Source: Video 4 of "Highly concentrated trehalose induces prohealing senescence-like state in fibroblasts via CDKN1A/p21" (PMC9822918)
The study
The authors add the disaccharide trehalose at high concentration to primary human skin fibroblasts, grown as monolayers or in collagen gels used to build skin equivalents, and test how it affects the cells' shape, growth and gene expression, and wound repair.

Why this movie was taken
It is one of four movies of fibroblast monolayers, with vehicle, trehalose at 30 mg/ml, trehalose at 100 mg/ml, or, here, sucrose at 100 mg/ml in the medium. Sucrose is another disaccharide, used as a comparison at the same concentration as the higher trehalose dose, to help judge whether osmotic pressure alone could explain what trehalose does. Imaging is phase contrast, in greyscale, with no fluorescent marker; a single field is shown. There are 156 frames, and the printed clock runs from 0 h to 51 h 40 min, which works out at about 20 min per frame. A 10 µm scale bar is at the lower left. The exact moment sucrose was added relative to the first frame is not stated.

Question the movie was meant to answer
How do the shape, behaviour and number of fibroblasts change, if at all, over about two days in concentrated sucrose?

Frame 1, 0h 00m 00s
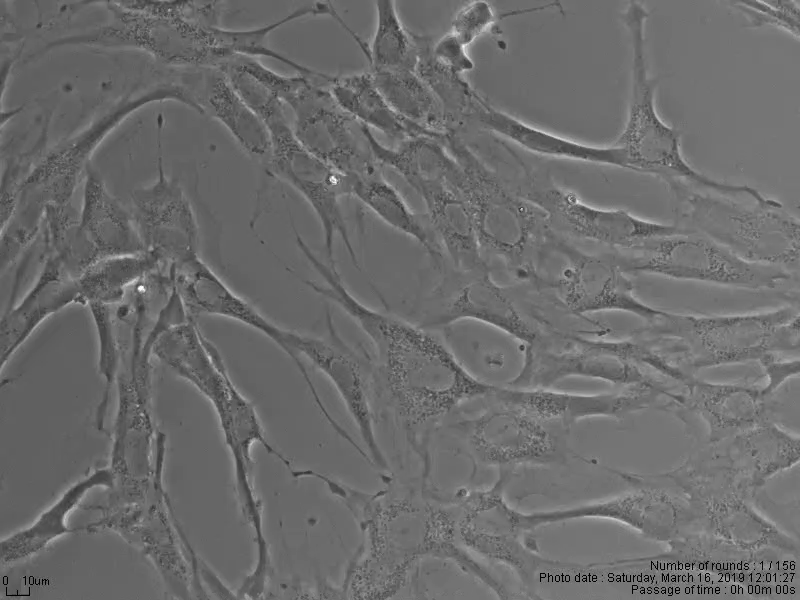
Primary dermal fibroblasts hold on to the dish through focal adhesions and pull on them with actomyosin. They normally crawl, divide and fill the open space until they form an aligned sheet. Sucrose at 100 mg/ml is about 290 mM, enough to roughly double the medium's osmolarity. Because sucrose crosses the plasma membrane very poorly, it should draw water out of the cells. From other work, cells shrunk this way take up ions and then organic osmolytes to regain volume, while crowding and stress signalling can slow division. The movie asks how much of that load these cells can tolerate.

The fibroblasts are now attached and spread in a network that is not yet confluent. Broad, thin cells overlap on one side of the field, while spindle and branched cells on the other are strung between anchor points, their inward-curving edges indicating tension. Long, thin tails suggest migration or partial retraction. Most cells have a clear oval nucleus within granular cytoplasm, probably mitochondria and vesicles, and look intact; one compact, bright cell near the upper edge may be rounding or dying. Some of the narrowing could already be osmotic, but with the time of addition unknown, one frame cannot separate that from ordinary fibroblast shape.

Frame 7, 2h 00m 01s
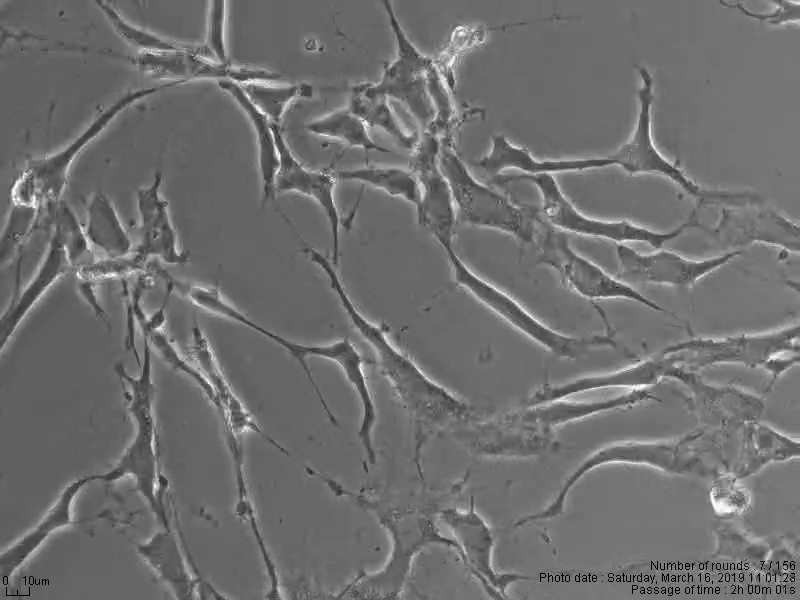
The fibroblasts are retracting across the whole field, turning from thin, overlapping sheets into narrow spindles and stars. The change is slight for the first 40 minutes, then gaps open between neighbours and widen steadily to 2 h. Cell tips mostly hold while the broad margins between them pull in, leaving fine strands on the dish, so adhesion is being lost mainly along the sides. The bodies grow darker with brighter rims and their nuclei become hard to see, as expected if the cytoplasm is thicker and more concentrated.

Water leaves cells within minutes, so a collapse that builds over two hours probably also involves actomyosin contraction and weakening adhesions, unless sucrose mixed in slowly. Most of the narrowing happened after the first frame, which makes ordinary shape a poor explanation.

In the last 40 minutes, bright, rough, rounded cells appear near the lower right and then the left edge. They look more like injured or detaching cells than mitotic ones, but their fate is not yet visible.

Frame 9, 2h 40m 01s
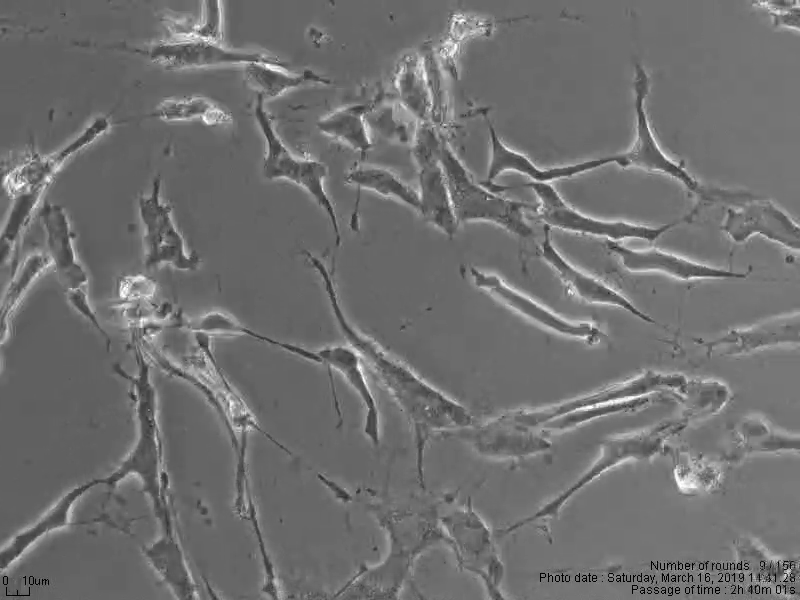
The fibroblasts are now losing their end attachments as well as their sides, so the network is breaking into separate cells. A long rod-shaped cell mid-field lets go of the central cluster within the first 20 minutes and shortens to a blunt-ended rod. On the left, an arched process pulls back more gradually, leaving a fine strand where it had reached its neighbours. A nearby spindle crumples, then lies as a compact, bright body beside that strand. Recoil along the cell's long axis suggests stored actomyosin tension, with adhesions to the dish or to neighbours failing under it; water loss alone would not easily explain cells releasing one after another.

The response is uneven: the branched cell at upper right barely changes. The bright cell at lower right turns ragged without dividing, and another compacts in the left cluster, which favours injury over mitosis. Neither has clearly left the dish, so death is not yet established.

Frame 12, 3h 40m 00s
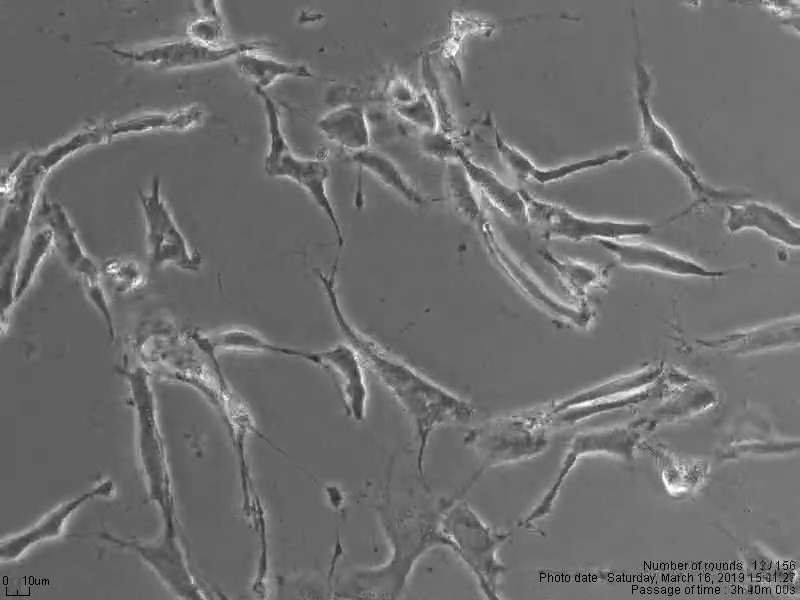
The fibroblasts are still rearranging, but the general collapse has slowed into separate local events. A spindle below the central cluster retracts into a compact, ragged body over the first 40 minutes, leaving its tail behind as a dark strand. The nearby sail-shaped cell later loses a corner, and at lower left a long arm parts from its neighbour and ends bluntly.

Other cells show that contraction can be reversed. The compact body at upper left stretches within 20 minutes into a rod meeting the arched process, so reading its crumpling as terminal would have been wrong. This probably reflects surviving cortical and adhesive machinery. The mid-field rod swings toward the central cluster and touches it without clearly lengthening, so its grip is probably weak and neighbours may be pulling it.

No cell divides or regains broad lamellae. Restored cell volume could aid re-extension, but volume cannot be measured here. The lower-right bright cell stays ragged, its fate unresolved.

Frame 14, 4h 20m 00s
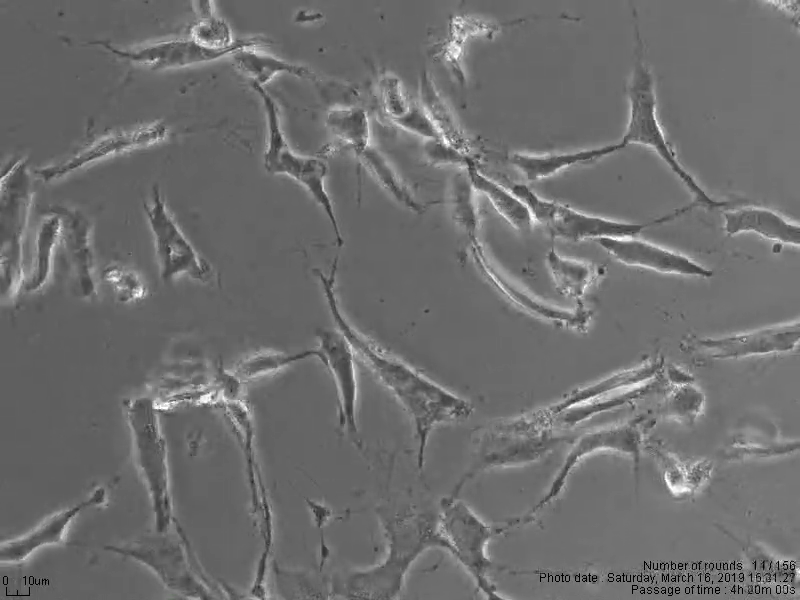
The fibroblasts have resumed pulling apart in places, so the slowdown noted earlier was not a settled state. In the first 20 minutes, the rod at upper left draws in its outer end, leaving fine strands; by 4h 20 it is a narrow spindle that meets the left cluster only at its near tip. Its earlier stretch therefore did not become lasting attachment at the far end. In the second 20 minutes, the cluster's lower tips release and its cells recoil upward into short, blunt bodies.

Below them, a broad, granular cell collapses progressively into a taut, bright bar between two narrow cells. Tension along the bar suggests that actomyosin still works and that some cell-to-cell attachments outlast the grip of the margins, although a dying cell stretched by its neighbours could look similar.

Elsewhere, the hooked cell beside the central triangular one straightens into a spindle, and the branched cell at upper right thickens, showing continued remodelling. The bright, ragged cells persist without dividing, their viability unresolved.

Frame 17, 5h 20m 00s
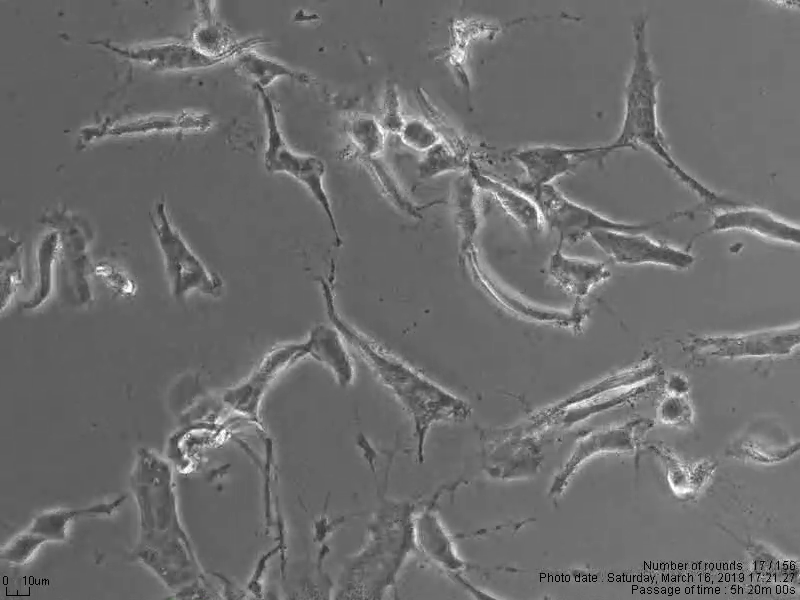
The fibroblasts are still losing anchorage, but a few are now widening again. The bright bar parts from the narrow cell on its left within 20 minutes, then curls into a ragged mass. It was therefore held under tension between attachments, but its appearance now favours an injured cell stretched by neighbours over active contraction. The freed narrow cell shifts downward and becomes broader and more granular, perhaps partial re-spreading, although overlap with the cell below could contribute.

Elsewhere, the tail of the spindle beside the central triangular cell shortens. The arched cell at lower right recoils into a blunt body, leaving a beaded strand that probably marks a broken process. The upper-left rod shifts away from the left cluster, mostly in the first 20 minutes, suggesting its near end let go.

Cells in the upper central cluster and at lower right compact into smooth, round bodies. None visibly divides: the lower-right pair was already separate. In contrast, a spindle near the upper-right branched cell fans out, so responses are diverging.

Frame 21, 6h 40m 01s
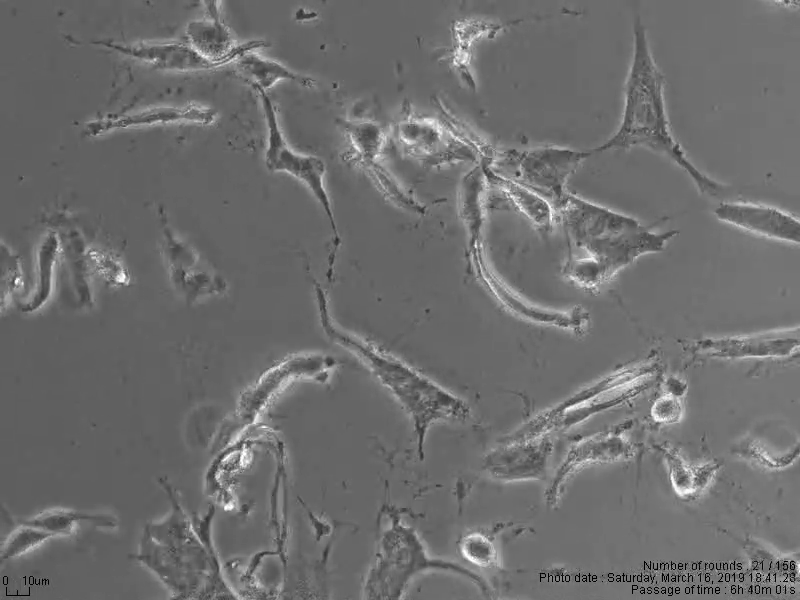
The fibroblasts are splitting into survivors that spread again and cells that fail. Beside the central cluster, narrow cells draw together and fan into a broad lamella with a ragged leading edge, although overlap makes individual contributions hard to separate. The wide cell at lower left flattens into a polygon, and the upper-right branched cell broadens until its nucleus shows, even as its link to the neighbour on its right parts. Such spreading requires working actin and new adhesions, and probably reflects some adaptation to the osmotic load.

In contrast, the isolated triangular cell at left turns pale and loses its bright rim within the last 20 minutes, while keeping roughly its old footprint. That abrupt loss of optical density suggests membrane rupture and leakage more than gradual flattening. The arched cell near mid-field draws in its broad end and finishes with a beaded, bleb-like tip.

A spindle at the bottom rounds smoothly over about 40 minutes, leaving strands behind; mitotic entry and detachment both remain possible. The round cell in the upper central cluster elongates, then becomes irregular, without visibly dividing.

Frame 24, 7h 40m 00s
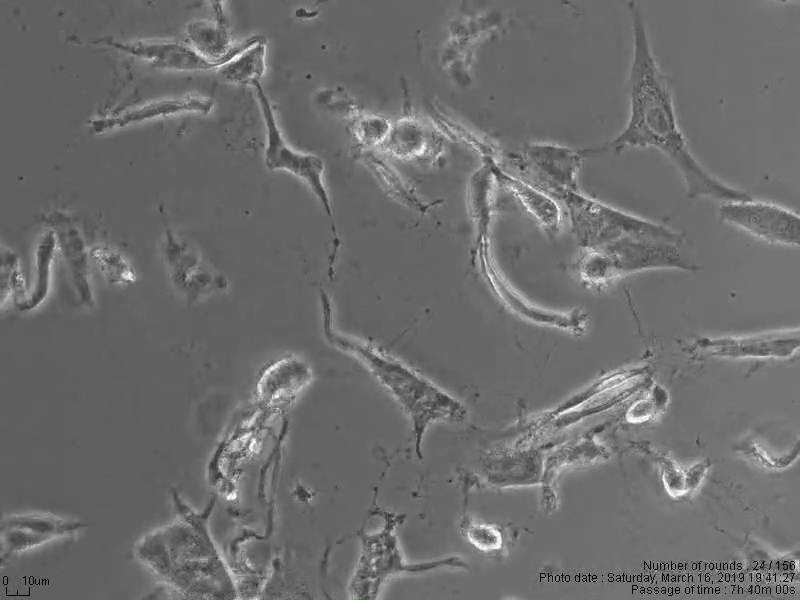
The fibroblasts continue to split into two groups, and a second cell now appears to lose its contents. The bright, ragged cell at the upper edge keeps its outline for 40 minutes, then turns pale within the last 20, as the triangular cell did earlier. This again suggests membrane rupture, making death more likely for ragged cells whose fate was unresolved.

Survivors rebuild adhesions. The central cluster's lamella first sends out separate processes, then fills in to a broad wedge with a smoother, tapered edge. The upper-right branched cell widens its lower arm and reaches the neighbouring spindle, so the earlier parting was reversible. Actin assembly and adhesion therefore still work here, probably helped by osmotic adaptation.

Contraction continues elsewhere: the arched cell above the lower-left tangle draws up into a compact body, mostly by 7 h 20. The round bottom cell becomes angular without dividing, weakening the mitotic reading. The two rounded cells in the upper central cluster were already separate, so their pairing is not division.

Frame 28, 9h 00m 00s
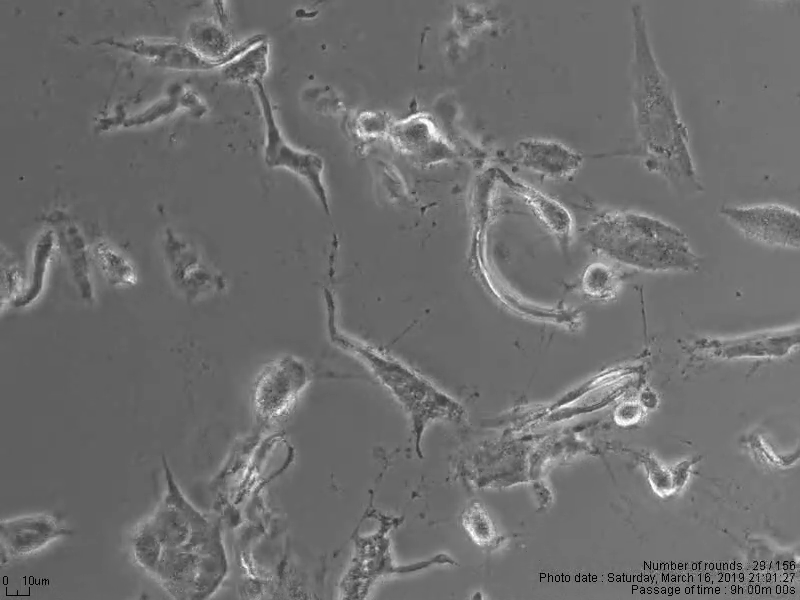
The fibroblasts lose much of the spreading they had regained, so their recovery was not yet stable. The central cluster's wedge loses its pointed tip by 8h 20, then pulls away from the cluster by 8h 40. It resolves into a small blunt cell, a granular oval cell and a round one, so it was several cells in contact. The upper-right branched cell holds its shape until 8h 40, then within 20 minutes drops its lower arm and side corner and becomes a narrow spindle, its nucleus hidden again. Such late, abrupt withdrawal fits adhesions failing under tension better than continuing water loss, though failing metabolism could contribute.

Elsewhere, the bent cell at the lower end of the upper-left cluster parts from its long, beaded tail, which stays on the dish; the upper-left rod crumples, and the lower-left polygon draws in its edges. The spindle below the upper central cluster pales and fragments, probably dying, while a rounded cell above it extends toward the cluster. No division is visible.

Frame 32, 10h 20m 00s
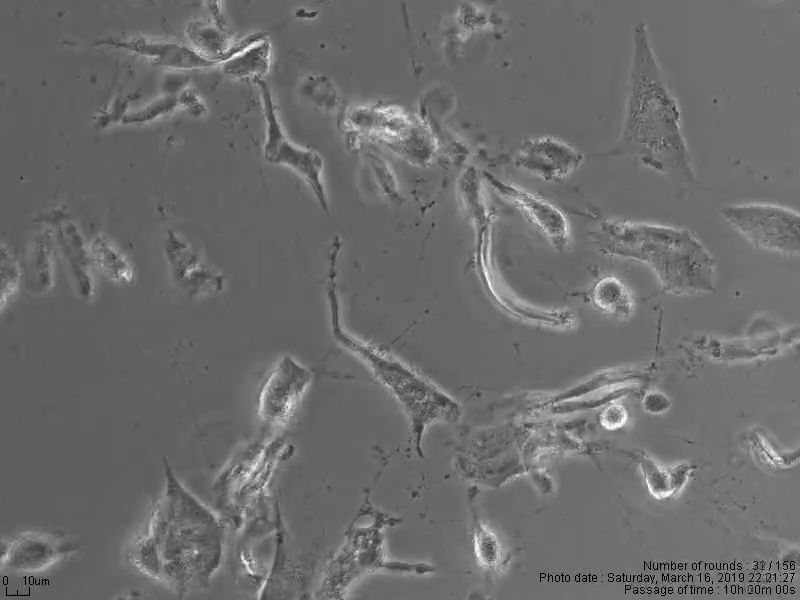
The fibroblasts are rebuilding some of the spreading they lost, while other cells fail. The granular oval cell freed from the wedge flattens and pushes its far end outward into a broad, pale-edged lamella, and its rear tapers as it moves away from the round cell. The upper-right spindle shortens at its tip but widens below into a triangle, so its withdrawal was not terminal. The round cell above the lower-left tangle regains corners, and the bottom round cell sends up an arm by 10 h 20 without dividing, which argues further against mitosis. These cells can still drive actin protrusion and probably renew adhesions, so spreading appears to be cyclic.

In the left cluster, the dark arched cell turns pale around 9 h 40 but keeps a faint outline, suggesting another membrane rupture. The rod at right also pales and bears a clear, rounded bleb by 10 h 20, consistent with membrane damage. The upper central bodies become one rough, granular mass, probably compressed or injured rather than fused.

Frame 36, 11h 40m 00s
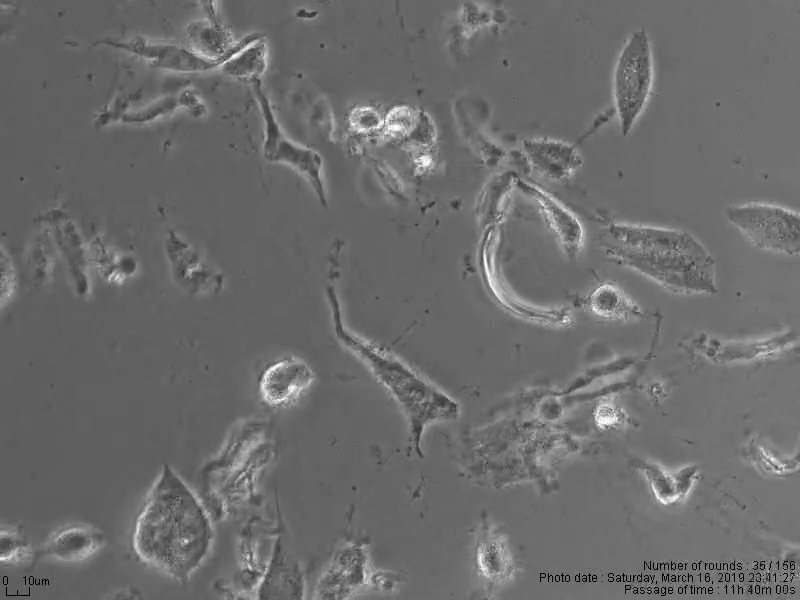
The fibroblasts lose spread area again, so another round of recovery fails to last. The upper-right triangle withdraws its broad base within 40 minutes and becomes a smooth, narrow spindle, while a process links its flank to the small blunt cell beside the central cluster by 11h 20. The body above the lower-left tangle loses its regained corners and rounds by 11h 00; the lower-left polygon draws in to a teardrop. This probably reflects tension exceeding weak adhesions. The granular oval cell with the lamella tapers but stays anchored.

Damage also advances. In the right-central tangle, the spindles fade, a clear bleb swells and a dark globule emerges, suggesting failing membranes. The bottom branched cell loses its arm and turns ragged, and the bottom round cell loses its own. The upper central mass resolves into separate bright, round bodies, supporting compression over fusion.

At lower left, two bodies joined by a strand are now visible, but no mitotic rounding preceded them and one lies at the field edge, so division is not established.

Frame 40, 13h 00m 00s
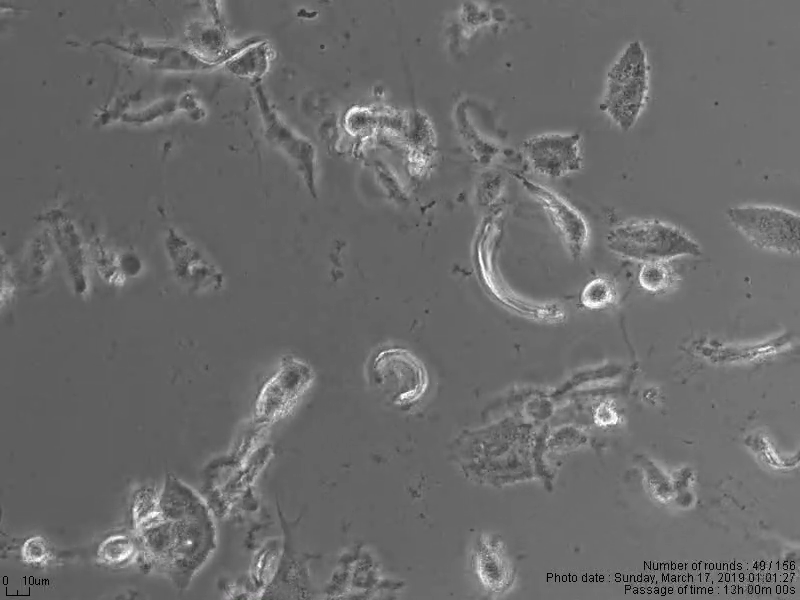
The fibroblasts go through another wave of detachment, and cells that had kept a firm hold now fail. The long-tailed cell in mid-field keeps its shape until 12h 20, shortens to a club by 12h 40, and by 13h 00 is a bright, curled crescent with only fragments left where its tail had been. Such delayed, sudden recoil again fits adhesions giving way under stored tension.

The lamella-bearing oval cell at right keeps its full breadth until 12h 00. Its lower margin turns ragged at 12h 20, and by 12h 40 it is a narrow lens with a bright round cell at its flank; with no mitotic rounding first, these were probably two overlapping cells. A round body also emerges on the lower-left teardrop, possibly another overlap, and turns ragged. The strand-linked pair beside it compacts instead of re-spreading, which argues further against division.

At upper right, the process joining the small blunt cell to the spindle lets go at the spindle's end by 12h 40, and by 13h 00 the spindle's edge roughens. The V-shaped cell at lower right pales and bears a dark globule, suggesting membrane failure. The arched cells at left barely change, as expected if already dead. No clear re-spreading offsets these losses.

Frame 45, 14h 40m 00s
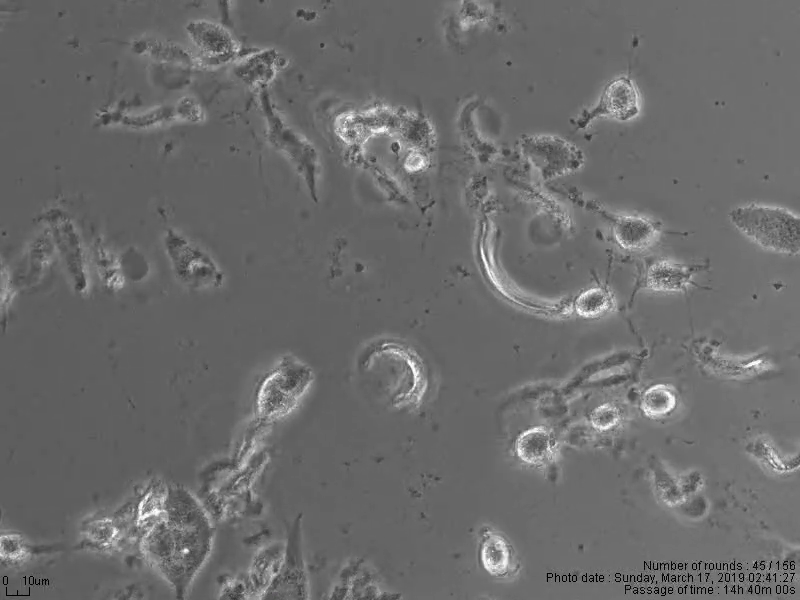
The fibroblasts keep giving up their hold on the dish, most of them abruptly. The leaf-shaped cell at upper right collapses by 13h 20 into a rough body, then smooths around one short tail. The lens-shaped right-hand cell and the broad granular cell in the right-central tangle stay spread until 14h 20, then round up within 20 minutes. Sudden recoil after long holding again suggests adhesions failing under actomyosin tension. Mitotic rounding remains possible, but nothing divides. The granular cell contracted beside tangle-mates that had already faded and blebbed, so neighbours differ widely in how long they last.

The round cell beside the lens-shaped one spreads by 13h 20 into an angular body with thin processes, and keeps that shape, so rounding can still be reversed.

The spindle inside the large crescent and the long spindle of the upper-left cluster both lose density between 14h 00 and 14h 20, each swelling a clear bleb beside it, probably from membrane rupture; blebs also enlarge in the left cluster and at lower right. A bright round cell appears beside the tangle at 14h 20 and shifts by 14h 40, probably a loosely attached or drifting cell.

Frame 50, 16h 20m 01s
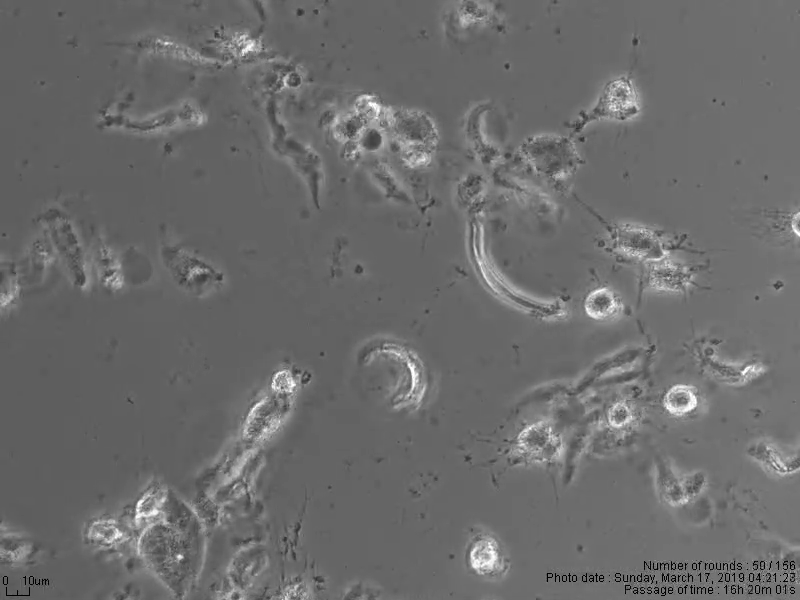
The fibroblasts still swing between release and renewed grip, and the re-spreading settles one doubt. The lens-shaped right-hand cell stays rounded until 15h 20, then within 20 minutes flattens into a spiky polygon like its neighbour and holds that shape. The rounded cell at the lower edge of the right-central tangle likewise sends out radiating processes by 15h 40. Neither divides, so their rounding was contraction rather than mitosis; spreading along fine processes suggests they reuse retraction fibres, though these are not the broad lamellae seen earlier.

Other cells let go. The granular leaf-shaped cell at the right edge holds until 15h 40, then by 16h 00 is a bright sphere trailing fine strands. The pointed cell at lower left loses its spike within the first 20 minutes.

Damage advances in the upper central mass, which breaks into swollen bodies with a dark globule by 16h 20, and in the upper-left cluster, where a similar globule appears by 15h 20; membrane failure is likely. The club-shaped body above the lower-left tangle constricts between 15h 00 and 15h 20 and parts into two unequal bodies. The smaller is as bright-rimmed as the larger, unlike the dull blebs elsewhere, so it is probably a cell fragment or a second, overlapping cell; no smooth mitotic rounding came first.

